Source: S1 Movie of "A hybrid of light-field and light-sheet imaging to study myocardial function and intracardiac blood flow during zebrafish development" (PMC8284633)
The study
The authors combine light-sheet and light-field microscopy to image heart wall motion and blood cells together in living, anaesthetised, agarose-mounted zebrafish embryos, 3 to 5 days post fertilization (this embryo's exact age is not stated).

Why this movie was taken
It is the basic demonstration of the dual-colour 3-D reconstruction, in Tg(cmlc2:GFP; gata1a:dsRed). Green is myocardium (light-sheet); red is blood cells (light-field). Images were acquired at 200 frames per second; the green volume is assembled from slices recorded over different beats, aligned by cardiac phase with the red data. Single-panel 3-D rendering: the first frame shows the heart surface, the last is labelled "Bisected version", with the wall cut open. A, atrium; V, ventricle. The caption says two cardiac cycles are shown. A dial marked "920ms" is empty in the first frame and filled in the last; 920 ms is probably the length of the displayed sequence, but this is not stated. Scale bar 50 µm.

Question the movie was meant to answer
How do the walls of the two chambers and the blood cells move, in space and time, over the cardiac cycle?

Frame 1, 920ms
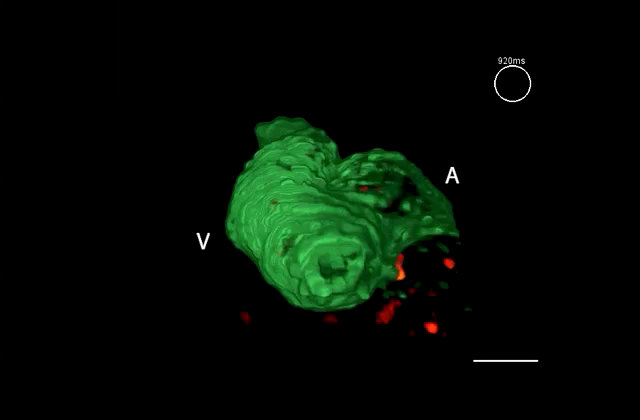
The embryonic zebrafish heart is a two-chambered pump in series. Venous blood enters the atrium, whose contraction fills the ventricle through the atrioventricular canal; the ventricle then ejects blood into the outflow tract. Normally a pacemaker at the venous inlet starts each beat, the canal delays conduction so the atrium contracts first, and developing valves limit backflow. Here cmlc2:GFP marks the cardiomyocytes and gata1a:dsRed the red blood cells, so the movie can relate wall motion to the blood it drives. If two beats span 920 ms, each lasts about 460 ms, or roughly 130 per minute, plausible at this age.

At this starting moment the ventricle is a broad, rounded sac with a near-continuous muscular wall, tapering to an extension that is probably the outflow end. It looks fairly full, but one frame cannot establish its phase. The atrium meets it at a deep cleft, and its GFP is dimmer and patchier, consistent with thinner muscle, though weak signal could also leave gaps. Most visible blood cells lie outside the GFP-labelled wall, several beside the atrium's open edge, where they are probably in the venous inflow. The intact ventricular surface hides most of its lumen, so few cells inside can be judged.

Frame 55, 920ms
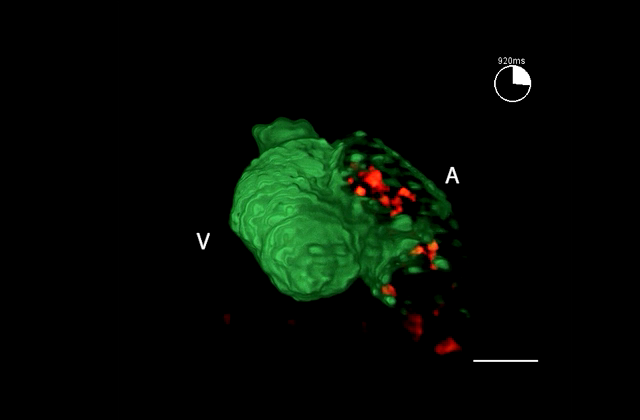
The heart has passed from the end of atrial emptying into ventricular contraction with atrial refilling, over about a quarter of the dial (roughly 230 ms, or half a beat, if it spans 920 ms). At first the atrium stays compact with almost no blood cells visible, while the ventricle holds or slightly gains size, so the earlier "fairly full" state was probably near end-diastole.

The atrium then expands and collects blood cells, and the ventricle shrinks progressively as its apex and atrial-facing side draw inward. The gap in its apical GFP closes, as expected if shortening cardiomyocytes thicken the wall. Ejection is inferred, since the wall hides the lumen.

The relaxed atrial wall spreads into separated GFP patches, probably because stretched, thin muscle falls below the display threshold. Those gaps also expose the lumen, exaggerating the apparent filling, but cells now lining the inlet support real inflow. The contracting ventricle may help by tugging on the shared junction.

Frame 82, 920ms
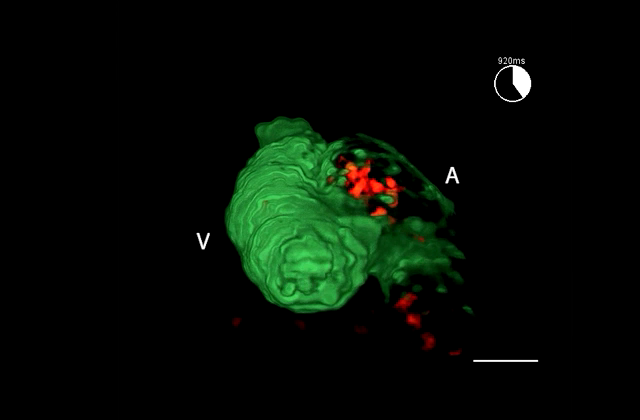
The heart is switching phase: the ventricle relaxes and re-expands as the atrium begins to contract, over roughly 130 ms if the full dial is 920 ms. The ventricle's apex and atrial-facing side, drawn inward during systole, push back out, slowly at first and then faster. Its refilling is inferred, because the wall still hides the lumen.

Atrial contraction appears to start at the venous end. There the scattered GFP patches merge into a continuous sheet, as expected when shortening cardiomyocytes thicken the wall, while the far atrial wall stays stretched and gappy. This order fits a pacemaker at the inlet, though tissue pushed by the expanding ventricle could contribute. Blood cells near the inlet join those deeper in the atrium, and the cluster packs closer to the ventricle, probably approaching the atrioventricular canal. Passage through the canal is not visible. Other cells remain just outside the inlet, so backflow can be neither shown nor excluded.

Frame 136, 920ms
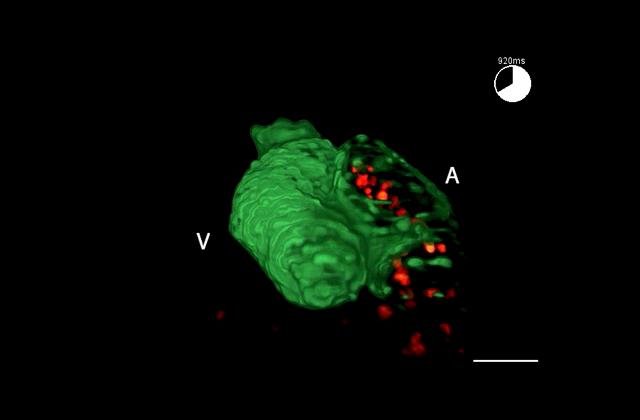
The atrium finishes emptying, then relaxes and refills as the ventricle begins its next systole. The wave of wall closure that began at the inlet now reaches the far atrial wall: its gaps fill, the venous margin draws toward the ventricle, and nearly all visible atrial blood cells disappear within roughly 80 ms. This order strengthens the case for inlet-first activation. The ventricle is at its fullest, its apical GFP gap reopened, so the atrial blood has probably crossed the canal, although a closing wall also hides cells.

The atrial wall then thins into patches again, slightly before the ventricle clearly shrinks, so muscle relaxation probably starts the refilling and ventricular tugging may add to it. Cells reappear first deep in the atrium, then string back to a crowded inlet. The deep ones could be retained cells newly exposed, fast inflow, or reflux through the canal. The ventricle's free wall moves inward and its apical gap closes. The repeat of the opening sequence half a dial later supports a beat of about 460 ms.

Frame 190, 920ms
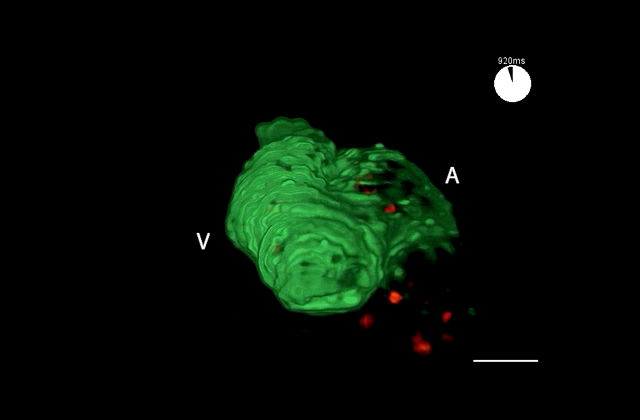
The heart completes a second cycle: the ventricle finishes systole while the atrium fills, then the atrium empties as the ventricle re-expands. Over the first half of the interval the ventricle draws in only slightly more, and the atrial blood cells pack into a dense column, consistent with venous inflow into relaxed muscle.

The inlet muscle then closes into a continuous sheet while the ventricle's outline is still small, and most of the outward expansion follows. This order suggests that atrial contraction drives much of the filling; in other embryonic zebrafish hearts atrial systole likewise produces forward flow through the canal (PMC3751826), although an earlier passive wave from ventricular suction is also described (PMC2773122). The outline hides the lumen, so early filling by relaxation could go unseen here. Closure again spreads from the inlet, and the blood cells cluster toward the ventricle, then largely vanish within about 50 ms if the dial spans 920 ms.

Blood-cell signal shows faintly through the ventricular wall, but similar traces near end-systole make it weak evidence of filling. A few cells remain outside the inlet; without tracking them individually, reflux stays unresolved. The ventricle's large size and reopened apical gaps return it close to its opening state, supporting two beats per sequence.

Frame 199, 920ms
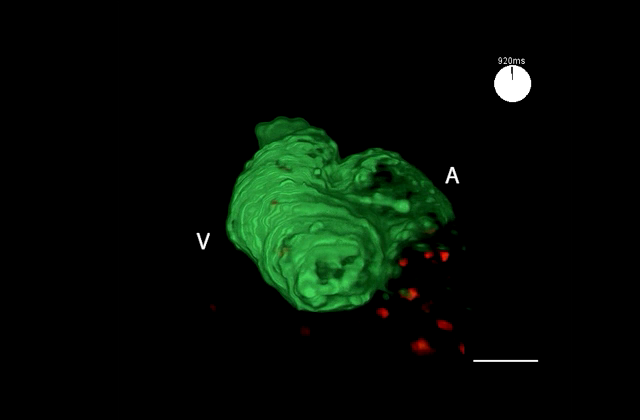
The heart reaches the turn of the cycle, with the atrium ending its systole and the ventricle near end-diastole, over roughly 40 ms on the dial. The last deep blood cells disappear from the atrium as its venous margin draws in slightly. A gap in the atrial wall stays open and shows almost no cells behind it, so the chamber has probably emptied, not merely been covered by closing muscle. That gap in a compact atrium also means stretch alone does not explain weak GFP.

The ventricle's outline barely changes, so filling has nearly levelled off, though its apical gap deepens, perhaps because the wall there is thin.

Blood cells meanwhile gather along the atrial inlet, late in the interval. They could be venous blood arriving for the next filling or cells pushed back by atrial contraction. Their abrupt appearance prevents tracing either path. A full ventricle, empty atrium and crowded inlet resemble the opening state, completing the second beat.

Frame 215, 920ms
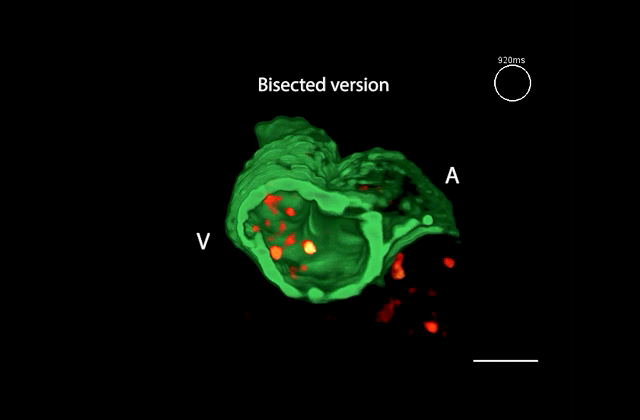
The heart is near ventricular end-diastole. The empty dial suggests the sequence has restarted, and the sudden opening of the ventricle is a display cut, not a contraction. The cut gives direct support for the filling that was previously inferred: about ten blood cells occupy the ventricular lumen, while few remain in the atrium. They cluster toward the free wall, away from the atrium, perhaps carried there by inflow; one moment cannot show their path.

The ventricular myocardium is roughly 10 µm thick, clearly thicker than the atrial wall, fitting its role of ejecting blood against higher pressure. Ridges and a small recess along its inner face could be early trabeculae or folds. The muscle narrows or breaks near the apex, supporting locally thin wall behind the earlier surface gap.

A narrow break in muscle facing the atrium is probably the atrioventricular canal. Its valve is mostly endocardial and unlabelled, so whether it is shut cannot be judged.

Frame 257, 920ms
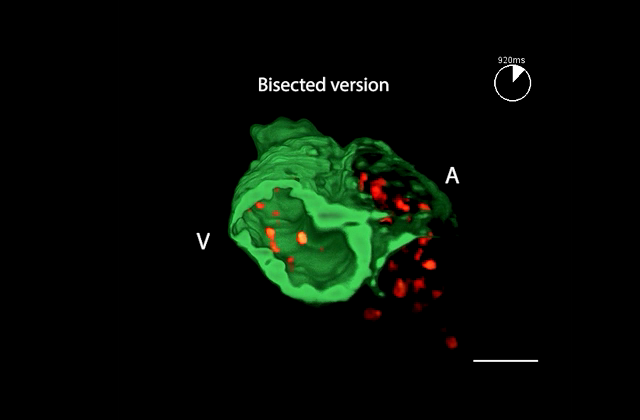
The heart enters ventricular systole while the atrium relaxes and refills, over roughly 110 ms if the dial spans 920 ms. The cut now shows the wall thickening that was earlier inferred: the apical and free-wall muscle becomes thicker and more continuous, sealing the apical breaks. The lumen therefore shrinks more than the outer outline, as expected when shortening cardiomyocytes keep their volume.

The upper group of ventricular blood cells moves toward the outflow side and then thins out, consistent with early ejection, though their exit is not visible and some may have left the cut volume.

The muscular break at the probable canal narrows to a slit before the ventricle clearly shrinks. Constriction there could help limit backflow, but motion through the fixed cutting plane could look similar.

The atrial wall again thins first, then blood cells crowd the inlet and fill the chamber. No ventricular cells gather near the canal, so reflux now seems a less likely source of the deep atrial cells than venous inflow.

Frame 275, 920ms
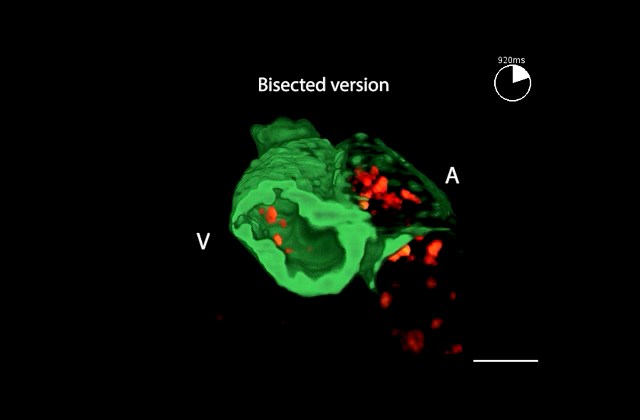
The ventricle is in mid-systole, ejecting blood while the relaxed atrium stores the next load, over about 75 ms if the dial spans 920 ms. Its muscle thickens by several micrometres around most of the chamber, but the inner surface advances unevenly: about 10 µm at the apex and atrial-facing side, hardly at all at the free wall. The outer surface follows by about 4 µm at the apex and 9 µm on the atrial-facing side. The lumen therefore narrows toward its outflow side as ventricular blood cells shift that way, and fewer remain visible. One bright pair moves in that direction midway, then its leading cell fades near a recess that probably leads to the outflow. Ejection thus gains support, though cells may also leave the cut volume. The outflow extension hardly moves, so the ventricle contracts relative to a nearly fixed outlet.

The muscular slit at the probable canal stays down to a notch about 4 µm wide without clearly vanishing. Atrial blood cells pack beside it, one staying almost still, with no visible crossing, as expected if the canal holds them until the ventricle relaxes. The unlabelled valve may provide the actual seal. Cells linger just outside the inlet, so atrial inflow may be slowing.

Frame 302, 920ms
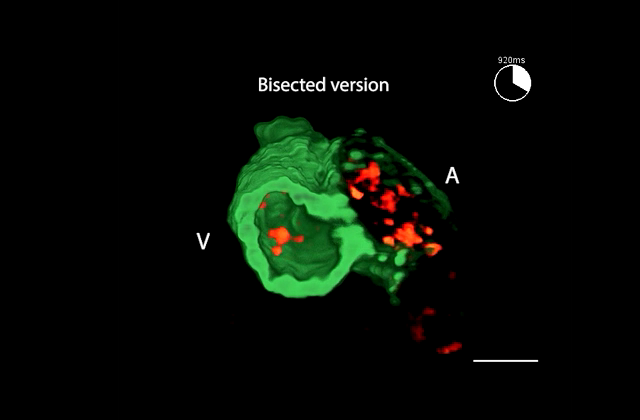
The ventricle passes from late ejection into early relaxation, over roughly 120 ms if the dial spans 920 ms. At first a blood cell moves into the outflow-side recess and fades behind muscle, consistent with the last of the ejection, while others hover inside as residual blood. After its smallest point the lumen grows rounder as the free-wall and apical muscle retreat by roughly 10 µm and thin, regaining about a third of the cross-section it had lost.

As that widening begins, blood comes back from the outflow side: a cell appears at the site of the recess, which has now closed, and travels about 20 µm inward in 20 ms, roughly 1 mm/s, to join the central cluster. Brief outflow reflux probably occurs before an immature outlet seals; a companion movie (S4) marks flow reversal at this place and phase in what appears to be the same heart. Entry from outside the cut volume could add to the cluster.

The notch at the probable canal meanwhile seals fully, then reopens as a slit only at the end, with no crossing, and the atrium stays loaded. Some widening thus precedes atrial emptying, so relaxation begins the filling, partly with returning blood.

Blood cells outside the inlet now lie within the atrium, so inflow had not ended. They move inward only slightly; the inlet wall, now broken into patches, also shifts outward past them.

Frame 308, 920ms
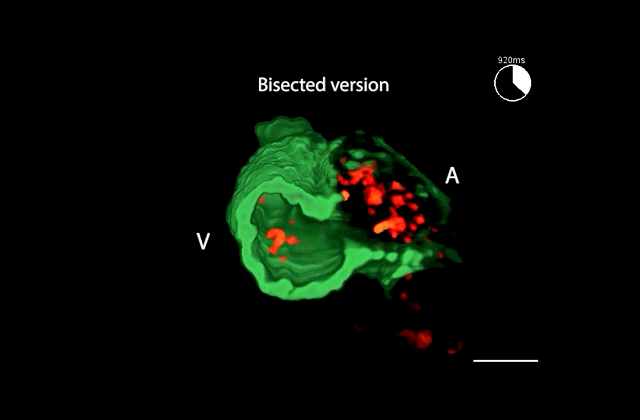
The heart moves from early ventricular relaxation into the start of atrial emptying, over about 30 ms if the dial spans 920 ms. The muscular lips of the probable atrioventricular canal part from a slit to a gap of roughly 15-20 µm, joining the two lumens in the cut view. The ventricular muscle thins and its cavity widens, so the expanding ventricle probably pulls the canal apart as its muscle relaxes. The lips fade as they retract, so motion through the cutting plane may exaggerate the gap.

At the venous inlet, the muscle patches begin to merge while the far wall stays thin, again fitting inlet-first contraction. Nearby blood cells move inward, and two bright ones approach the canal, one reaching its lip. This fits atrial pressure beginning to drive flow toward the ventricle, but no cell visibly crosses, and the ventricular cluster only loosens slightly. Cells also appear just outside the contracting inlet; venous arrival and reflux remain possible.

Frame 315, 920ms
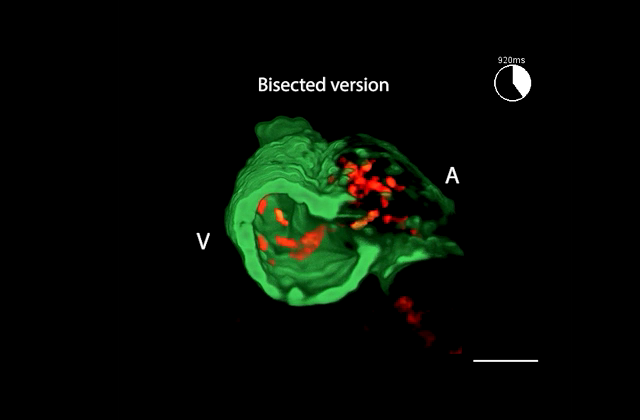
The atrium now drives blood through the open atrioventricular canal, and this is the clearest evidence yet of inflow, over roughly 30 ms if the dial spans 920 ms. Blood cells appear in the canal and just inside the ventricle, singly at first, then as a dense stream trailing back toward the opening. One bright cell, if correctly matched, crosses the lumen at about 3 mm/s, and the stream's elongated shapes probably reflect cells in file or motion blur.

The residual cluster splits and moves against the free wall as the stream enters, so inflow probably pushes older blood aside. This supports the earlier guess that inflow carries cells there.

Atrial cells meanwhile thin out near the inlet and draw toward the canal, while wall patches merge. The ventricle widens quickly, its atrial-facing and apical sides moving out by roughly 10 µm, much faster than while the canal was shut. Atrial contraction therefore probably adds the rapid phase of filling to a slower start made by relaxation. Cells persist outside the inlet, and their paths remain ambiguous, so some reflux is still possible.

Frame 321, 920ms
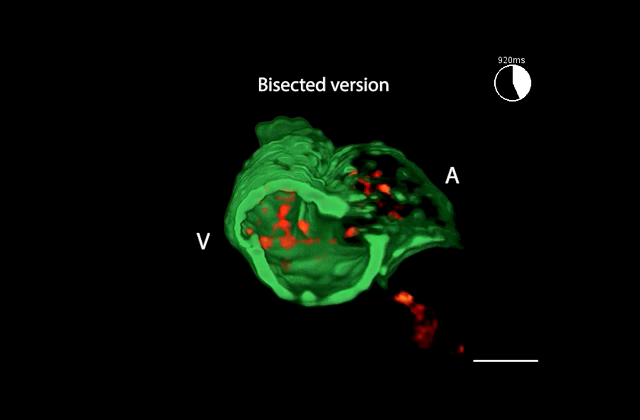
Atrial contraction continues to fill the ventricle, but the dense part of the inflow passes and single cells follow, over about 35 ms if the dial spans 920 ms. An elongated cell or short file slides through the canal and joins the stream, which then detaches from the canal and breaks up deeper in the lumen. Another cell, if matched correctly, speeds up as it enters the canal, as expected where flow narrows. The cells spread near the free wall and toward the outflow side, so the wall may be redirecting the inflow.

The ventricle's atrial-facing lip moves toward the emptying atrium, and its free wall thins around an opening recess. The canal may therefore advance over atrial blood while contraction drives that blood in.

The atrium loses most of its cells and shrinks, but gaps remain in its wall, so emptying is not just concealment. Cells accumulate outside the inlet with no visible passage outward, which slightly favours venous arrival over reflux.

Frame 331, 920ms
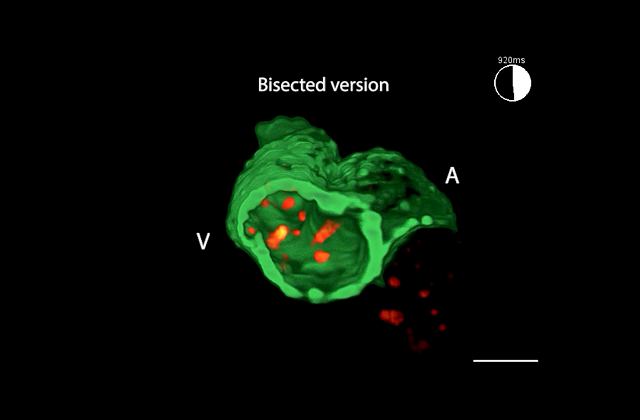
The atrium delivers its last blood and the ventricle reaches end-diastole, over roughly 50 ms if the dial spans 920 ms. A blood cell at the canal enters the ventricle, followed by an elongated cell or short file, while the last visible atrial cells vanish as the inlet wall closes. Inside the ventricle most cells now drift or hover, so the inflow has lost momentum.

The canal narrows from a wide gap to a slit as separate muscle strands fill in and the ventricle's atrial-facing lip meets the opposite one. The ventricle's outline shrinks only slightly, so canal muscle probably contracts after the atrium and before strong ventricular systole. This strengthens the constriction idea, although the cutting plane could contribute and the valve is unlabelled.

Outside the inlet, clustered cells stay nearly still during atrial emptying, as if venous inflow were stalled. They then abruptly scatter, some nearer the inlet; resumed arrival and reflux remain possible. The full ventricle and narrow canal resemble the first bisected view half a dial earlier.

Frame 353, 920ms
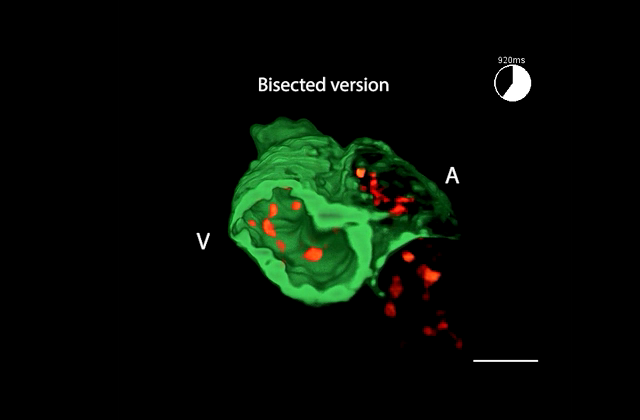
The ventricle begins its second bisected systole while the atrium relaxes and refills, over roughly 95 ms if the dial spans 920 ms. The muscular lips at the probable canal meet first, before the apical breaks seal and the wall clearly thickens. That order recurs from the previous beat, favouring canal constriction as a real step.

The atrial-facing wall then moves inward about 10 µm. Blood cells near the free wall string out toward the outflow side and become fewer, consistent with early ejection, while a central cell barely moves, so flow is uneven across the lumen. A faint cell lingers inside the closed canal without visibly crossing.

In the atrium, a deep bright cell emerges as a crescent at the edge of a gap opening in the thinning wall. It was therefore probably uncovered rather than refluxed, so atrial emptying was likely less complete than it looked. More cells soon fill in behind it, and others crowd outside the inlet, fitting venous inflow.

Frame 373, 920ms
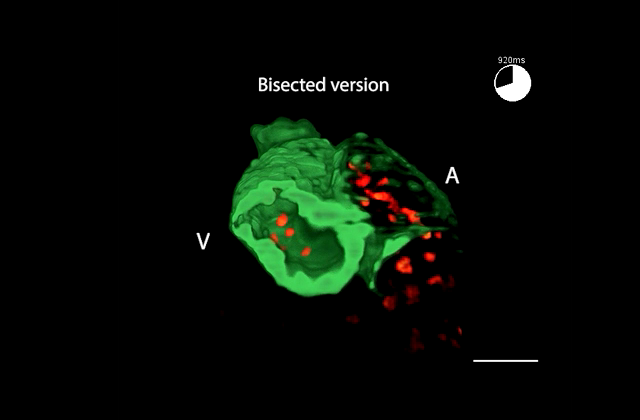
The ventricle moves through mid-systole while the atrium loads, over roughly 90 ms if the dial spans 920 ms. The apical and atrial-facing muscle thickens inward; the outer surface retracts by about 5 µm at the apex and nearer 10 µm on the atrial-facing side, while the inner surface moves further at both, so the lumen narrows toward the outflow side, much as in the previous beat. The central blood cell that had barely moved now travels steadily that way, about 35 µm if correctly matched, somewhat faster in the second half. Ejection thus recruits central blood after blood near the free wall. Another cell reaches the outflow-side recess and disappears as the recess tightens, again consistent with exit.

The canal muscle stays shut apart from a thin notch. The faint cell beside it fades in place, so it shows no backflow.

Outside the atrium, one cell reaches the inlet margin and disappears behind its muscle, while a bright cluster advances to the margin, then slows. Inside, the cells lengthen into a string reaching back to the inlet. This favours venous arrival over reflux during this phase, and fits relaxed muscle accepting blood as its GFP patches separate.

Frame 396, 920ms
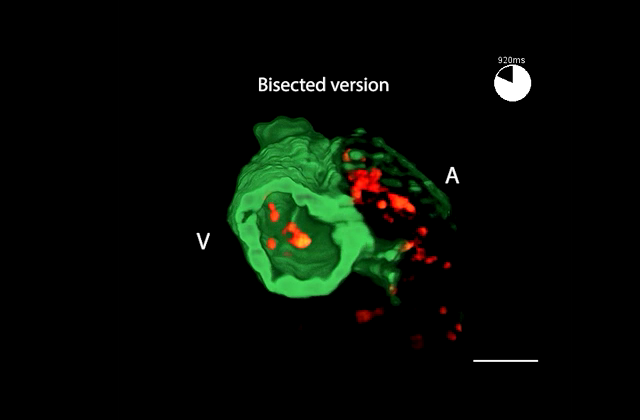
The ventricle passes from the end of ejection into early relaxation while the atrium stays loaded, over roughly 100 ms if the dial spans 920 ms. Early on, a blood cell reaches the outflow-side recess and smears out there, as in the previous beat, but several others remain as residual blood. Later the free wall and apical muscle retreat by roughly 10 µm and thin, rounding the lumen.

As the lumen widens, the flow at the outlet reverses. The smeared cell rounds up again and moves about 15-20 µm inward within roughly 20 ms, and a second cell appears at the outlet and follows at about 1 mm/s. Cells along the free wall also stop moving toward the outflow and spread back, forming a bright central cluster. The canal muscle seals and then shows only faint slits, with no cell crossing, so the atrium is not the source. Brief reflux from the outflow, joining residual blood, is the likeliest explanation; it recurs at the same phase of both beats, and a companion movie (S4) marks flow reversal here in what appears to be the same heart. Cells entering the cut volume could contribute.

Atrial blood cells pack beside the closed canal. At the inlet, a bright cluster halts against the muscle, then gives way to smaller cells as that muscle breaks into patches. Venous blood still borders the atrium, but its entry is unresolved, and atrial contraction has not clearly begun.

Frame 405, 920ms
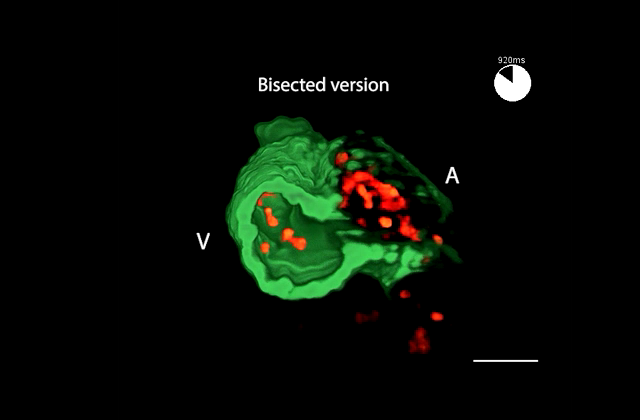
The ventricle relaxes further and the atrioventricular canal opens as the atrium begins to contract, over roughly 35 ms if the dial spans 920 ms. Faint slits in the canal muscle widen to a gap of about 18 µm, still bridged by a thin strand, while the ventricular muscle thins and the lumen broadens toward the canal. No blood cell crosses and the ventricular cluster only loosens, so, as in the previous beat, ventricular relaxation probably parts the lips before substantial flow begins.

Venous entry, unresolved last time, now gains support. A bright cell at the inlet muscle clears it before the gap is wide, then travels about 20 µm toward the canal, with others following. The inlet muscle merges slightly later, while the far wall stays patchy. Inflow may thus begin this movement, with inlet-first contraction then adding force. The deep atrial column also loosens and spreads toward the canal mouth. Cells outside the inlet appear without traceable paths.

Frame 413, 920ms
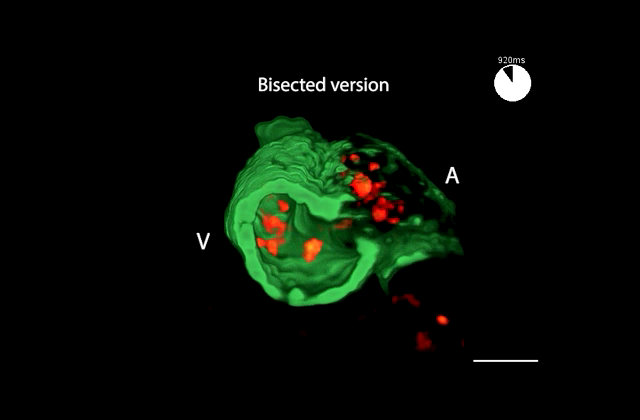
The atrium drives its second bisected stroke, filling the ventricle through a fully open canal over roughly 40 ms if the dial spans 920 ms. The canal lips separate first, as the bridging strand vanishes. A faint blood cell then appears at the opening, followed by an elongated streak inside the ventricle, probably a file of cells or motion blur. If correctly matched between moments, it travels at about 2-3 mm/s, close to the previous beat. The stream reaches the older cells near the free wall and breaks up, while another elongated cell enters the canal behind it, so filling continues.

The deep atrial column first compacts toward the canal, then thins into two clusters. Inlet muscle merges into a sheet while the far wall stays gappy, again fitting inlet-first contraction. The ventricle expands most on its atrial-facing and apical sides, by roughly 10 µm, as its wall thins. Cells outside the inlet show no traceable inward or outward passage, so reflux remains unresolved.

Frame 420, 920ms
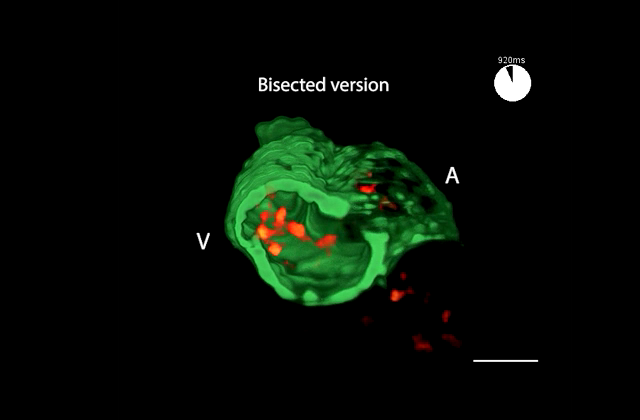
The atrium's stroke peaks and begins to run out, and the ventricle nears its fullest state, over roughly 35 ms if the dial spans 920 ms. The faint blood cells at the canal prove to be the front of another dense stream. The stream crosses the lumen and packs against the free wall, and some cells then spread toward the outflow side, probably deflected by the wall. A thinner file follows, detaches from the canal and barely advances, suggesting that the driving pressure is fading.

The deep atrial clusters thin to a few cells as wall patches merge and the inlet margin retracts. Dark gaps persist with few cells behind them, supporting true emptying. The ventricular free wall thins around a reopening recess, and the atrial-facing lip moves about 9 µm toward the atrium, recalling the canal advance of the previous beat. Muscle strands are filling in beside the canal, but it remains open.

Cells outside the inlet move little as the muscle withdraws; one newly visible there could be arriving, refluxed or uncovered.

